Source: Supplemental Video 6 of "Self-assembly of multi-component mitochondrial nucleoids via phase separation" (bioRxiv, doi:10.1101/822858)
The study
The authors ask how the mitochondrial genome and its main packaging protein, TFAM, are organised into nucleoids. They use purified components in a test tube as well as human cells.

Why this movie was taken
It is a photobleaching (FRAP) experiment on a droplet made in vitro from TFAM and mitochondrial DNA; there are no cells in the frame. The mix was 25 µM TFAM and 100 ng/µl (about 10 nM) mtDNA in 150 mM NaCl, 20 mM Tris-HCl, pH 7.5, imaged 30 minutes after mixing. Two panels show the same droplet side by side: left, red, TFAM (DyLight594 label); right, green, mtDNA (Alexa488 label). Part of the droplet is bleached with light; the exact bleach time and spot size for this movie are not stated. There are 80 frames, 15 s apart; the printed clock runs from 00:00 to 19:45 (min:s). Scale bar 1 µm.

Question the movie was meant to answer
After bleaching, does the fluorescence of TFAM and of mtDNA change in the bleached region over time, and if so how much and how fast for each?

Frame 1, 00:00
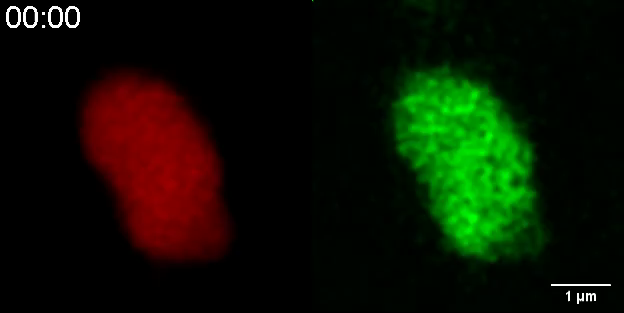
TFAM and mitochondrial DNA have condensed together into a dense droplet, with no cell or membrane around it. TFAM is a two-HMG-box protein known to bind DNA with little sequence specificity, bend it sharply and bridge neighbouring duplexes (PMC6600607). Its grip is tight: nanomolar affinity, and about five minutes on a single stretched DNA once free protein is removed (PMC5331113). Many such contacts along a 16.5 kb genome can gather both partners into one phase, a model for how a nucleoid packs its DNA. TFAM also forms droplets without DNA (Video S5 of the same paper). The two partners should move very differently: a small protein can unbind and rebind elsewhere, whereas a long DNA held by many TFAMs at once can move only by slow rearrangement of the whole chain. Bleaching part of the droplet tests this, because signal returns only if unbleached molecules move in.

Here both components fill the same body, about 3.4 by 1.9 µm, with little signal outside, and neither shows a clear bleached zone, so this is probably the pre-bleach state. TFAM is spread fairly evenly except at one corner of the narrow end, where TFAM and especially mtDNA are weaker. The mottled mtDNA could be uneven chain packing or simply noise in a weaker signal. The droplet is elongated and slightly indented even 30 minutes after mixing, whereas the TFAM-only droplet of Video S5 is almost round. The DNA therefore probably makes the interior very viscous or partly elastic, possibly holding an incomplete fusion.

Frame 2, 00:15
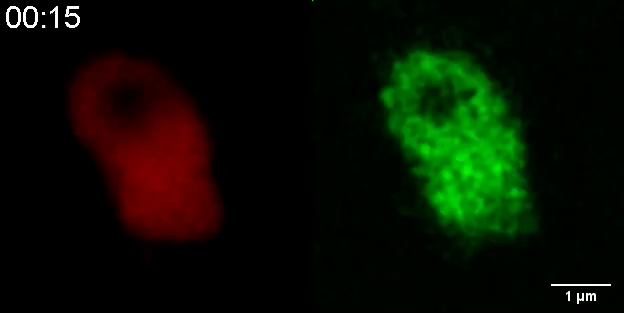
The bleach has now destroyed dye on both TFAM and mtDNA in one patch, confirming that the first frame was pre-bleach. The molecules are presumably still there but no longer emit, so this is the starting point for recovery. Both partners show a dark patch about 0.6 µm across at half depth, inside the broader end of the droplet and ringed by labelled material, so unbleached molecules could enter from every side in the plane. At the centre, TFAM signal is down to about 12% of the unbleached end and mtDNA to about 25%.

The two holes are equally wide, and the surrounding lobe has dimmed for both partners: TFAM there has fallen to roughly half of the unbleached end, mtDNA to about two thirds. A halo around the bleaching beam, stronger for the TFAM dye, explains this best. Fast exchange of TFAM within the first 15 seconds is not needed to explain the wider TFAM shadow, though this one frame cannot exclude it. The droplet keeps its outline while shifting about 0.3 µm as a whole. The fine mtDNA mottling is not preserved, which favours noise over fixed packing.

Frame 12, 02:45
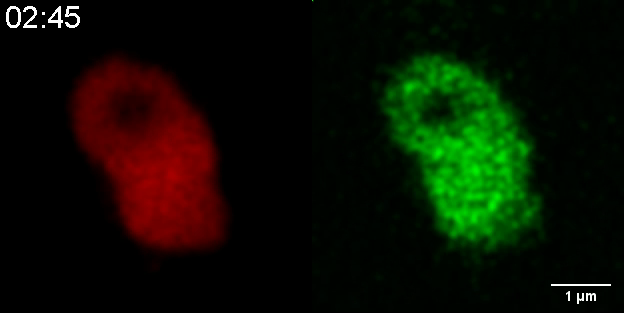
TFAM is already returning to the bleached patch, slowly, while the mtDNA stays put. Two and a half minutes after the bleach, TFAM signal in the hole has more than doubled, from about 12% to 25% of the unbleached end. The mtDNA hole fluctuates around 20% without filling.

The way TFAM returns is informative. The lobe around the hole and the unbleached end brighten as well, and the hole keeps its width of about 0.6 µm. Mixing inward from the rim should widen and blur the hole; a rise everywhere suggests instead that labelled TFAM is arriving from the solution across the whole condensate. Brighter imaging alone could lift every region, but not the hole's share of the unbleached end.

A freely diffusing protein would cross this distance in well under a second, so something holds TFAM back. On single DNA molecules it stays bound for about five minutes (PMC5331113), so slow binding turnover is a reasonable guess. The mtDNA chains are probably held by many TFAM contacts and entanglement. The droplet keeps its indented, elongated shape, consistent with a very viscous or partly elastic interior.

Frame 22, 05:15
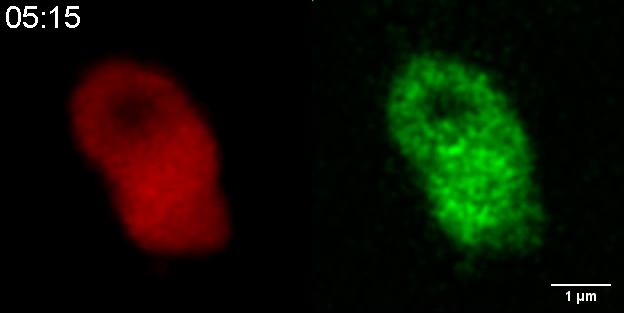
TFAM keeps building up in the bleached patch and throughout the condensate, while the mtDNA shows no net movement into its hole. Five minutes after the bleach the TFAM hole has reached about 29% of the unbleached end, and that end is itself about 20% brighter than before the bleach. The mtDNA hole stays near 21%; its outline and depth vary between frames without a filling trend.

Since the bleach, hole, lobe and unbleached end have gained similar amounts of TFAM signal, somewhat less in the hole. Mixing inside the droplet would fill the hole at its neighbours' expense, and that is not seen. Entry from solution fits better, and the supply is plausible: at roughly 30 bp per bound TFAM (PMC5331113), 10 nM mtDNA offers only about 5.5 µM of sites for 25 µM TFAM. The surplus can join through DNA or through TFAM's contacts with itself. A change in dye brightness or laser power could add to the rise.

The difference between the partners is what I would expect if a small protein can enter and find sites, while each genome is held by many contacts at once. The droplet remains elongated, so its interior is still not visibly relaxing toward a sphere.

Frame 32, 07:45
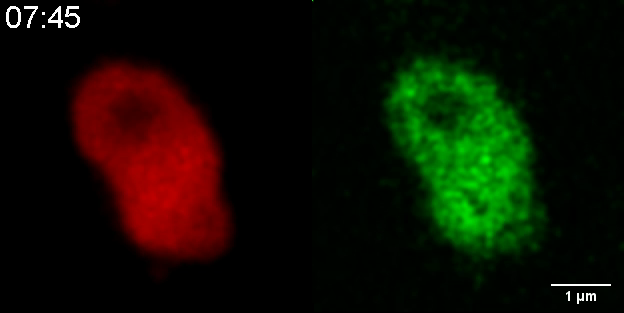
TFAM continues to recover at a steady, slow pace: the hole has risen from about 29% to 35% of the unbleached end over these two and a half minutes, and the surrounding lobe is also closing on that end. The TFAM hole still looks dark because its surroundings brighten at the same time.

The pattern left by the bleach is not spreading. The hole is still about 0.6 µm wide, and its deficit against the lobe, in signal units, is no smaller than just after the bleach. From this lack of widening, TFAM already in place diffuses locally no faster than roughly 10⁻⁵ µm²/s. Recovery is therefore better explained by unbleached TFAM arriving throughout the body than by neighbours trading places.

The mtDNA hole persists, with only frame-to-frame changes in outline and depth, as expected if many TFAM bridges and entanglement hold each genome.

The hole also acts as a mark on the material: it stays in the same part of the lobe without stretching or drifting, so there is no sign of internal flow. The indentation and a tiny TFAM-containing nub at the narrow end persist too, so surface tension is not visibly reshaping this probably very viscous or gel-like body.

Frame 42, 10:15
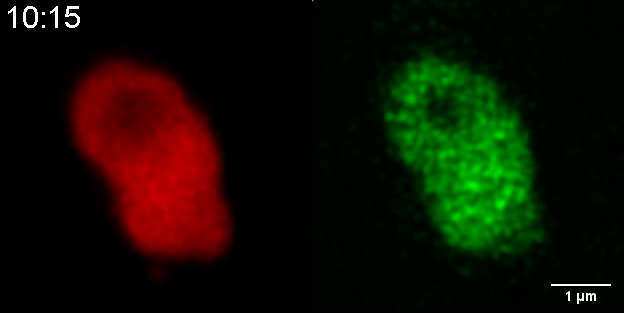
TFAM is still accumulating across the whole condensate, and the bleached patch shares in it. Ten minutes after the bleach the hole stands at about 41% of the unbleached end, up from 35% at 07:45, as part of a steady rise. The unbleached end is now about 40% brighter than before the bleach.

Two length scales test how TFAM gets in. If it diffused from neighbouring material, mixing time would grow with distance squared, so the sub-micrometre hole should even out well before the gradient across the lobe. Instead hole, lobe and unbleached end have gained similar signal since the bleach, and neither the hole's deficit nor the lobe's deficit has shrunk. Only their share of a growing total has. This argues for resupply from solution, with the earlier TFAM largely staying where it is.

The TFAM body has also swollen a little: across its narrower half it is about 6% wider than just after the bleach, with edges as sharp as before, which fits net uptake rather than defocus. The mtDNA at the unbleached end has dimmed by about a tenth, possibly from this dilution plus dye loss. The mtDNA hole remains near 22%, so the genomes have probably made little net movement. The indentation and nub show no visible relaxation.

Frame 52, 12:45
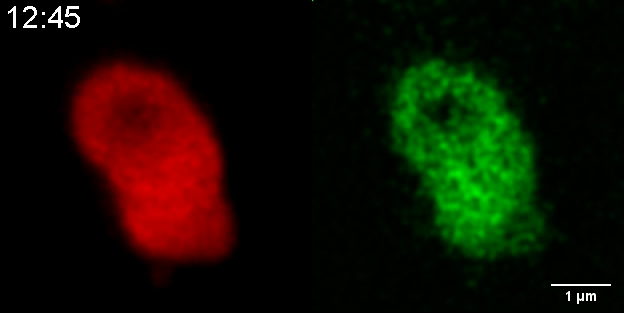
TFAM keeps entering, more slowly in relative terms, while the mtDNA pattern is frozen. The TFAM hole has gone from about 41% to 44% of the unbleached end over these two and a half minutes, and the lobe from about 65% to 68%. The change is small beside the frame-to-frame noise but continues the steady rise, and the condensate as a whole is still brightening in TFAM.

The mtDNA hole is as distinct as before, near 22% of the unbleached end, with no filling trend more than 12 minutes after the bleach. A 16.5 kb genome has a contour length of about 5.6 µm, longer than this droplet, so one chain could in principle reach across the hole's edge. Loose, wriggling segments should blur that edge even if whole genomes stayed put. Its persistence suggests that segments are also restrained at the scale we can resolve, probably by TFAM bending and bridging. New TFAM can evidently join without loosening this DNA mesh. In cells, TFAM-packed nucleoids measure only about 110 nm (PMC6600607).

The indentation and nub persist, again showing no visible relaxation.

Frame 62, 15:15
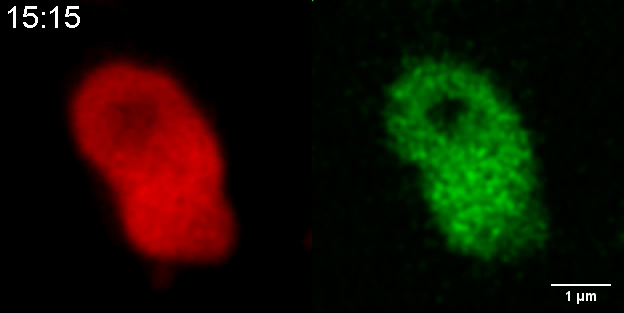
TFAM goes on refilling the bleached patch, now to about 48% of the unbleached end, while nearly 15 minutes after the bleach the mtDNA hole is as dark as ever. The TFAM hole is soft-edged but has not widened or moved, so the recovery is still a rise across the whole condensate and not a spread from the rim. The mtDNA around its hole has stayed at about two thirds of the unbleached end since the bleach, compared with about 85% before it. That bleached halo has not filled either, so the genomes are held over the whole lobe.

A small neighbouring body, roughly 0.3 µm across, repeatedly enters and leaves the edge of the field from about 13:30. At 13:45 and 14:45 it carries both TFAM and mtDNA, so it is probably a tiny condensate. It shifts position between frames while the mtDNA pattern in the large droplet stays put, so whole condensates can move even when their DNA does not mix. It stays in the same vicinity, perhaps because it is loosely tethered, and does not fuse with the droplet.

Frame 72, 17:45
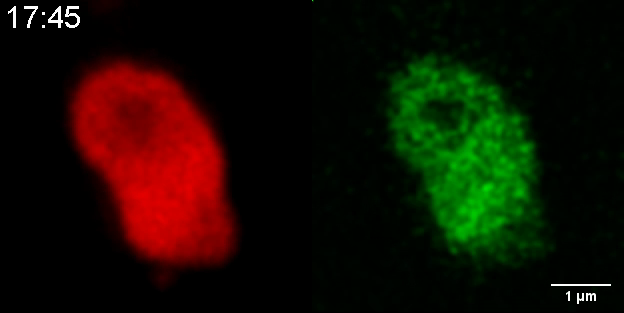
TFAM is still gaining in the bleached patch, now about 52% of the unbleached end against 48% at 15:15, while mtDNA shows no net recovery. A little under half of the TFAM contrast lost to the bleach has come back. The mtDNA hole is briefly shallower around 17:15 and then as dark as before, so that is noise and not exchange, which could not undo itself.

The TFAM hole keeps its width and its deficit in signal units, so the TFAM present at the bleach still shows no sign of spreading. Two readings remain. Either labelled TFAM is added everywhere on top of long-lived bound TFAM, or bound TFAM is slowly replaced from solution while imaging brightness also drifts upward. The first needs no coincidence to keep the deficit constant, so I favour it, but this movie cannot fully separate them. Both require TFAM to enter the dense interior.

The mtDNA, held by many contacts per genome, shows no sign of mixing. The persistent indentation shows no visible relaxation of the material, although the body is slightly larger than at the start.

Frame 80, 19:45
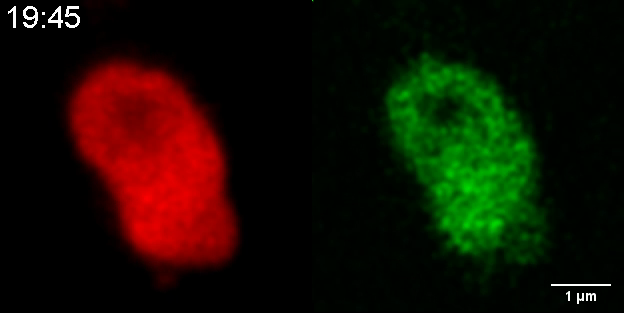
TFAM ends the recording partly recovered and mtDNA does not recover. About 19.5 minutes after the bleach, the TFAM hole has risen from about 12% to 52% of the unbleached end, with the last few minutes nearly flat, and the dimmed lobe to about 73%. The mtDNA hole is still near 20%, alternating between compact and broad with no lasting narrowing.

TFAM has also increased overall: the unbleached end is about 70% brighter than before the bleach, and the gain is similar in the hole, the lobe and the end. The condensate thus appears to have taken up TFAM while its old bleach pattern stayed in place. The body is about a tenth wider across its narrower half, but its aspect ratio is still about 1.8 and the indentation remains. A DNA network that swells without flowing would look like this, so the material is probably gel-like or extremely viscous, presumably crosslinked by TFAM, on this timescale.

One corner of the narrow end carries much less mtDNA signal than its TFAM signal would suggest. Its share of mtDNA was low from the first frame, while uptake has made its TFAM stand out more. It could be a smaller condensate that joined without mixing, or simply a thinner part of the droplet.

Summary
TFAM binds, bends and bridges DNA, and gathers with mtDNA into one dense condensate without a membrane. At 00:00 both partners fill the same elongated body. By 00:15 bleaching has left a 0.6 µm hole in each, within the broader lobe, and dimmed the lobe around it. TFAM then returns slowly and steadily, while mtDNA does not. TFAM also brightens in the lobe and at the unbleached end, by nearly the same amount as in the hole, and the hole neither widens nor drifts. The likeliest reading is that labelled TFAM enters the whole condensate from solution, with little sideways mixing of the TFAM already there. Each genome is probably held by many bridges and entanglement. The body swells slightly but stays elongated and indented, as expected for an extremely viscous or gel-like DNA network. The TFAM-only droplet in Video S5 of the same paper is almost round, so the DNA probably sets the shape.

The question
The movie answers it for the ordering. As a fraction of the unbleached end, TFAM in the hole goes from 12% at 00:15 to about 25% at 02:45, 41% at 10:15 and 52% at 19:45. It had been about 100% before the bleach, so a little under half the lost contrast returns. The rise fits a time constant of roughly 16 minutes, with some slowing at the end; the final plateau is not reached securely. mtDNA in its hole stays at about 20% throughout, with no trend, and its dimmed lobe does not fill either. The same measurement that detects TFAM recovery finds none for mtDNA. HP1α-DNA condensates behave similarly, with slower and less complete recovery of DNA than of protein and non-round shapes (PMC13618613). The TFAM figure should not be turned into an internal diffusion constant, because the recovery does not look like spreading from the rim.

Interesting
First, TFAM rises by almost equal amounts in hole, lobe and unbleached end. The unbleached end finishes about 70% above its pre-bleach level, and the body's narrower half becomes about 12% wider with equally sharp edges. The hole's deficit in signal units stays constant. This suggests net uptake on top of long-lived bound TFAM. Confidence is moderate: laser drift or changing dye brightness could contribute, and exchange plus drift could mimic it. The TFAM-only droplet of Video S5 brightens evenly too, so the effect does not need mtDNA. Imaging unbleached droplets beside fluorescent beads, or adding TFAM with a second dye after assembly, would test it.

Second, the TFAM-containing nub at the narrow end is a faint trace at 00:00-00:15 and brightens in place, without approaching from outside. It was probably there from the start and gained TFAM with the rest of the body, so docking is not supported. Confidence is moderate. Three-dimensional imaging would show how it is joined.

Third, one corner of the narrow end is poor in mtDNA from the first frame, and its TFAM stands out more as TFAM accumulates. Droplets of different composition may have joined without mixing, though a thinner edge could look similar. Confidence is low. Merging condensates made with differently labelled mtDNA would test it.

